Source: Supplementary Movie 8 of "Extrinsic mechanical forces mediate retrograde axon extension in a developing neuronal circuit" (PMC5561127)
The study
The authors film the olfactory placodes, paired groups of neurons beside the brain, in living zebrafish embryos between about the 12- and 24-somite stages. They track cell movements and axon formation, and use drugs, mosaic perturbations and laser ablation to test what drives them.

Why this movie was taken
It is part of the description of actomyosin in individual placode cells. Cells from a ßactin:myosinII-GFP donor injected with membrane Cherry mRNA were transplanted into an otherwise unlabelled wild-type embryo, so only scattered cells are visible. Green is myosin II-GFP; magenta is membrane Cherry (cell outlines). No perturbing treatment. Single panel, dorsal view, cells from the centre of the placode. The dashed line probably marks the brain surface, as in the paper's other movies. The printed clock runs from 0 to 250 min; the frame interval is probably 10 min. Scale bar probably 10 µm, as in the matching figure. The exact movie caption was not available.

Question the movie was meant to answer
Where is myosin II in these cells over time, and how does its location relate to any change in cell position or shape?

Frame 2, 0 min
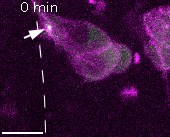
The olfactory placode is a cluster of young neurons lying against the side of the brain, which they must wire with axons while the cluster is still taking shape. A cell body can change position by pulling itself along or by being displaced by its surroundings, and an axon can form by a growing tip or by a soma moving away from an anchored tip. Non-muscle myosin II, which slides actin filaments to generate contractile tension, could contribute to either. Where it concentrates is therefore informative: at the rear it might squeeze a soma forward, at the front it might pull, and at a tip it might support constriction or attachment. Location alone shows where force could be made, not that it is made there.

At the start, what look like three overlapping donor cells are already polarised. Two rounded somata, which I will call upper and lower, taper together to the presumed brain surface, and a third rounded outline shows behind their outer ends. No long axon is evident between soma and brain. Myosin II-GFP is concentrated in a small spot at the narrow end (arrow), past which a thin extension continues out of the field. The membrane is bright there too, but the spot carries about three times more myosin relative to membrane than the taper around it, so crowded membrane alone does not explain it. In the somata myosin is cytoplasmic and fills mostly the outer half, probably because the nucleus occupies the brain-facing half. It forms no obvious cortical band at the far side. The neighbouring cells further from the brain show no comparable focus.

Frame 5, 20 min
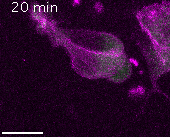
The donor cells are drawing out a narrow stalk between their somata and the brain. The broad taper seen at the start has thinned into a neck, while the cell bodies have become rounder and more clearly set off from it. The cells also lengthen: the myosin focus shifts about 1.5 µm towards the brain-facing end and the upper soma's outer end about 2 µm the other way, so modest stretching accompanies a redistribution of cell volume away from the narrow end. The third cell's rounded lobe slides about 3 µm along the outer side without getting further from the brain, so the somata are not retreating as a group. This could be the first step of axon formation, but whether the tip is anchored or advancing is not yet clear.

Myosin II-GFP stays as a compact focus near the tip at 10 min; by 20 min its peak has halved and the signal is split between two weaker spots. The focus may have partly disassembled, as actomyosin assemblies often do, or slipped partly out of the imaged plane. No distinct myosin band lines the thinning neck or the somata's edges, so nothing here shows local contraction squeezing the cell bodies away from the brain.

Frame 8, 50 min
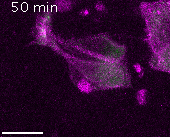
The two tapering cells now each seem to have their own slender process to the brain-facing end. The shared neck has resolved by 50 min into two strands with a gap between them, joining at a broader, membrane-rich tip. That tip sends out a fine filament from 30 min, long and curved at 40 min and shorter at 50 min, so it looks like an exploratory, filopodium-like protrusion, probably driven by actin. The third cell's lobe slips behind the lower soma and can no longer be told apart by 40 min.

The distance from tip to the somata's far ends has barely changed, because both shifted by about 2 µm in the same direction, as did nearby fragments. The processes are therefore thinning and separating more than lengthening, and the common shift probably reflects tissue movement or drift.

Myosin II-GFP regathers in the tip as an elongated patch. The amount there returns nearly to its starting level, but the peak stays little more than half of what it was at 10 min, so this is a looser assembly rather than the original compact focus. It is still more than twice as strong relative to membrane as the adjoining process, so it is a real enrichment and could support tension or adhesion. The somata keep mostly cytoplasmic myosin, with no sustained rear band, even as their outlines become more angular.

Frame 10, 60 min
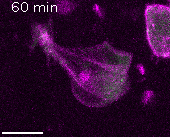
The lower cell's process is drawn out into a thin, straight shaft, its bare length growing by roughly 3 µm, the first sign in this movie of an axon lengthening between soma and tip. The myosin-bearing tip itself shifts by about 1.5 µm towards the somata, and nearby fragments move about 1-1.5 µm, so the tip is not simply held while everything else retreats. The somata's far edges hardly move further out.

A pale crescent about 3-4 µm wide appears below the lower soma, separated from it by a distinct membrane line. It looks like the third cell emerging from beneath rather than the lower soma expanding. The neighbouring cell's outline also changes abruptly, so a different optical section may contribute.

Short, faint filaments project from the tip and upper process, suggesting that the tip still explores, or grips, its surroundings.

Myosin II-GFP remains enriched in the tip but is less compact, extending into the adjoining process. The soma's signal stays mostly cytoplasmic, and one tiny speck near its far side is not a rear band. Tip myosin could help hold or tension the process; nothing here shows myosin pushing the soma.

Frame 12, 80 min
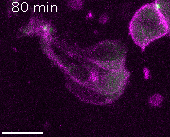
The donor cells now remodel their brain-facing end while their somata hardly advance. The tip bends sharply, and by 70 min a broad extension turns aside from the process, still present at 80 min and about 6 µm from the bend. Persisting longer and broader than the earlier filaments, it may be a growth-cone-like protrusion turning along the presumed brain surface.

Myosin II-GFP marks mainly the bend, sharpening there into a compact focus, with only weak signal further out. The focus is several times stronger relative to membrane than the process around it, so it is a local enrichment and could supply tension or support attachment where the process turns.

The somata do not retreat: their far edges move less than 1 µm, and the upper cell rounds up again. The lower cell's process, straight at 70 min, bows by 80 min, so it is probably not under strong end-to-end tension now. Somal myosin stays cytoplasmic and heavier in the outer half, without a rear band. Further from the brain, a myosin spot appears at a contact between two neighbouring cells at 80 min, so such foci are not unique to these tips.

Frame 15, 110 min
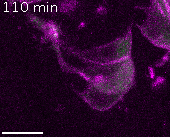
The brain-facing tip behaves like an exploring growth cone, trying several directions before settling on one. The side extension splits into several projections by 90 min. At 100 min one branch, carrying some myosin, points back along the presumed brain surface and another the opposite way; by 110 min the first has largely gone and the other is a broader process.

Myosin II-GFP follows this remodelling. It scatters into small specks at 90 min, then gathers at the swollen bend, where it could help retract the lost branch or stabilise the bend.

The somata move outward only about 1-1.5 µm while the bend shifts nearly 3 µm the same way, so the process does not lengthen overall. It is straight at 100 min and kinked at 110 min, which again argues against steady end-to-end tension.

The upper soma's far corner sharpens into a spike facing a fine point on a neighbour, perhaps a stretched contact or a protrusion. No myosin focus or rear band marks it. The third cell's outline is now distinct below the lower soma, which becomes the middle one of three.

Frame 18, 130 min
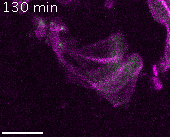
The donor cells rearrange at their outer ends while still converging on the same brain-facing tip, which stays within about 1 µm. The third cell changes most: by 120 min it tapers alongside its neighbour's process and has a pointed outer corner, and by 130 min a rounded lobe, apparently its own, bulges about 2 µm past the middle soma. The upper and middle somata do not move outward, so this looks like sliding or reshaping between neighbours rather than collective retreat, though a shift in focal depth could contribute.

The upper cell loses its spike as the facing neighbour withdraws, which fits a released contact or a retracted protrusion.

Myosin II-GFP disperses at 120 min as the tip widens, then reappears at 130 min as several specks in the now forked tip and upper process, consistent with repeated assembly during remodelling. A brief brightening at the middle soma's outer edge overlaps dense membrane and does not last. The lobe has no myosin rim, so local rear squeezing remains unsupported.

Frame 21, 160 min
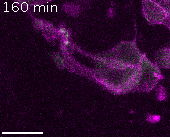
The somata now move away from the brain while their shared tip stays nearly in place, the clearest sign so far of axons lengthening by soma displacement from a held end. In other zebrafish recordings, olfactory placode cell bodies move laterally while their axon tips stay attached at the brain, a mode called retrograde extension [PMC11666240]. The third cell's outer edge advances steadily by about 4-5 µm, and the upper soma's by roughly 3 µm, while the tip's bend shifts only about 1 µm and nearby fragments show no matching outward drift. Unlike at 130 min, this looks collective, although the third cell's own process is hidden by overlap.

The tip is held but not static: its side branch hooks by 150 min, then becomes a broader projection bearing a fine filament. The upper soma also extends a thin thread, either a filopodium or a stretched contact.

Myosin II-GFP gathers in the bend at 140 min, then spreads into a chain of specks there, with a weaker patch on the lower process. It could help anchor or tension the tip. The outward-moving somata keep cytoplasmic myosin without a rim at either end, which gives no support for rear squeezing. Whether they are carried or move themselves is unclear here, because the fragments that would report tissue drift do not share this step.

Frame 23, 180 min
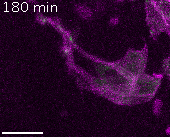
The brain-facing ends now thin into more axon-like processes as the somata and surrounding tissue move away from a retained tip. The broad side projection narrows by 170 min into a slender strand, and its far end stays within about 1 µm through 180 min. The upper cell's thin process lengthens by roughly 4 µm as its soma withdraws. The upper and middle somata shift about 3 µm, but nearby fragments and neighbouring cells shift about 2-4 µm in a broadly similar direction, so the somata are probably carried with the tissue. The tip resists that shared shift, which favours attachment, though a focal change could exaggerate the thinning.

Myosin II-GFP spreads from the bend into specks along the distal strand and junction, where it could support tension or narrowing. The somata stay diffuse, without a rear band. A bright myosin spot at a neighbour's edge at 170 min fades as that edge becomes pointed, again showing that foci are transient and not tip-specific. The upper soma's thread shortens to a spike.

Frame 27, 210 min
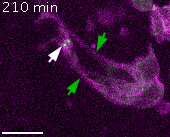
Two recognisable axons (arrows on the two shafts) now link the somata to the brain-facing junction, which stays within about 1.5 µm as the upper soma's outer edge moves roughly 3 µm away. The lower cell's process is drawn into a longer, more even shaft. Nearby fragments shift about 1.5-3.5 µm, so the somata are probably carried with the tissue while the junction is held. The upper axon fades near the junction at 200 min and is faint at 210 min beside a small bead; it probably leaves the focal plane rather than breaking.

Myosin II-GFP is weak at the junction at 190 min, then reassembles into one bright focus at 200 min and two at 210 min (arrow at the junction). Relative to membrane these are about six times stronger than the surrounding axon, so crowded membrane cannot explain them. They sit where a new side branch appears and the distal strand hooks, so myosin could help anchor or remodel this site.

The upper soma's spike stretches towards its neighbour until 200 min, then shortens, probably a released contact. That neighbour carries an equally bright myosin spot at its corner at 200 min, weaker by 210 min, so strong foci are not special to axons. The somata keep diffuse myosin, without a rear band.

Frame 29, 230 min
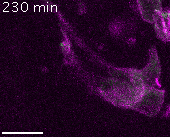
The brain-facing junction is still held while its branches are pruned, so the contact persists but its exploratory shape does not. The side branch folds back alongside the lower axon by 220 min and is gone by 230 min, leaving a thickened patch beside it. The distal strand's hook straightens and points along the presumed brain surface, leaving the field. The junction ends within about 1 µm of its earlier place, while the third cell's outer margin moves about 2 µm and nearby fragments 3-4 µm away. That again fits somata carried with the tissue from a retained tip.

The upper axon is continuous at 220 min, confirming that its earlier fading was not a break. The lower shaft's fading at 230 min is probably also focal.

Myosin II-GFP shifts from two foci to one on the junction's soma-facing side at 220 min, then to a weaker spot on its edge, off the brightest membrane. It could help retract the branch. The somata remain diffuse without a rear band, even as the upper spike broadens.

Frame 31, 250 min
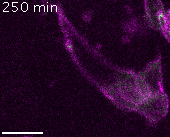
The two axons are now smoother, continuous shafts running toward the brain, a simplification rather than a new burst of lengthening. By 240 min the thickened patch left by the lost side branch has merged into the lower axon, which comes fully back into view and confirms that its earlier fading was focal. The two axons now visibly meet about 6-8 µm beyond the myosin-bearing swelling. The spot I called the junction therefore now lies on the lower axon's shaft, not where the two meet.

Myosin II-GFP stays in that swelling as a single focus, many times stronger relative to membrane than the shaft on either side. The swelling moves only about 1 µm, while the third cell's outer margin moves roughly 2 µm and several fragments 2-4 µm. The third cell shows no myosin rim.

Across the movie, myosin recurs in the brain-facing part of the axons, not at the somata's rear. The true axon ends now lie beyond the field, so this need not be the attachment point. The position suits local tension, branch remodelling or attachment, with somata probably carried by surrounding tissue, though location alone cannot establish either.

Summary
Olfactory placode neurons wire to the brain while their cluster is still being shaped. Here, three overlapping donor neurons that are already polarised form axons mainly as their somata move away from brain-facing ends that move less. This fits the retrograde extension known in this tissue, in which axon tips stay attached to the brain while cell bodies move laterally [PMC11666240]. At 0 min the cells taper to a myosin-rich point by the presumed brain surface. From 20 to 60 min this taper thins into processes, and from 30 min the tip sends out protrusions, which branch and remodel repeatedly until about 230 min. The clearest outward soma movement runs from 130 to 210 min, when two axons become distinct. By 250 min they are smooth shafts that leave the field.

The outermost soma edge moves roughly 14 µm over the movie. The third cell probably forms that edge at both ends, but overlap hides it between. The myosin-bearing region shifts about 6-7 µm the same way, so it lags behind the somata rather than staying fixed. Nearby fragments often move with the somata, suggesting that surrounding tissue carries them, but they do not share the step at 130-160 min. Drift, focal changes and overlapping cells limit these measurements.

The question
The movie answers partly. Myosin II-GFP repeatedly concentrates in the brain-facing part of the cells: one compact focus at 0-10 min, a looser patch at 30-50 min, specks at 90, 130 and 180 min, two foci at 210 min, and a shaft swelling at 250 min. Relative to membrane these are about two to ten times stronger than the adjoining process, so crowded membrane does not explain them. The somata hold cytoplasmic myosin, heavier in the outer half until about 120 min and more even later, with no sustained rear band. The same reporter does show bright foci at somal edges in cells of the paper's convergence movie, so strong ones would be detectable; weak cortical myosin could be missed. Total signal at the brain-facing end falls about fivefold over the movie and the somata's about twofold, through bleaching, thinning or focus as well as any true loss.

The foci come and go during thinning, bending and branch remodelling, while the somata move away. This fits local tension or attachment better than rear squeezing. Location alone shows neither force nor necessity. In the paper's axon-cutting movie, one neuron whose axon was cut still moved laterally about as far as its uncut neighbours, which favours displacement of the soma without pull or push along its axon.

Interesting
First, the myosin-bearing swelling ends on the lower axon's shaft, 6-8 µm before the axons meet, where a side branch was lost by 230 min. Myosin may mark a former growth-cone or pruning site rather than the attachment point. Confidence is moderate. Imaging actin and adhesion markers in single labelled cells, then inhibiting myosin locally, would test this.

Second, the upper soma repeatedly forms spikes toward neighbours on its outer side (110, 180-210, 250 min), sometimes shortening as neighbours withdraw. Adhesive contacts might pass tissue pull to the soma, but these could be ordinary protrusions. Confidence is low. Cutting a spike by laser and measuring recoil, with cadherin imaging, would distinguish them.

Third, neighbouring cells show myosin spots at edges or contacts (80, 170, 200, 250 min) about as bright as those in the axons, so foci are not unique to axon ends. They could tighten cell contacts during rearrangement. The spots are clear, their role is not. Junction markers and laser cutting at these contacts would test it.

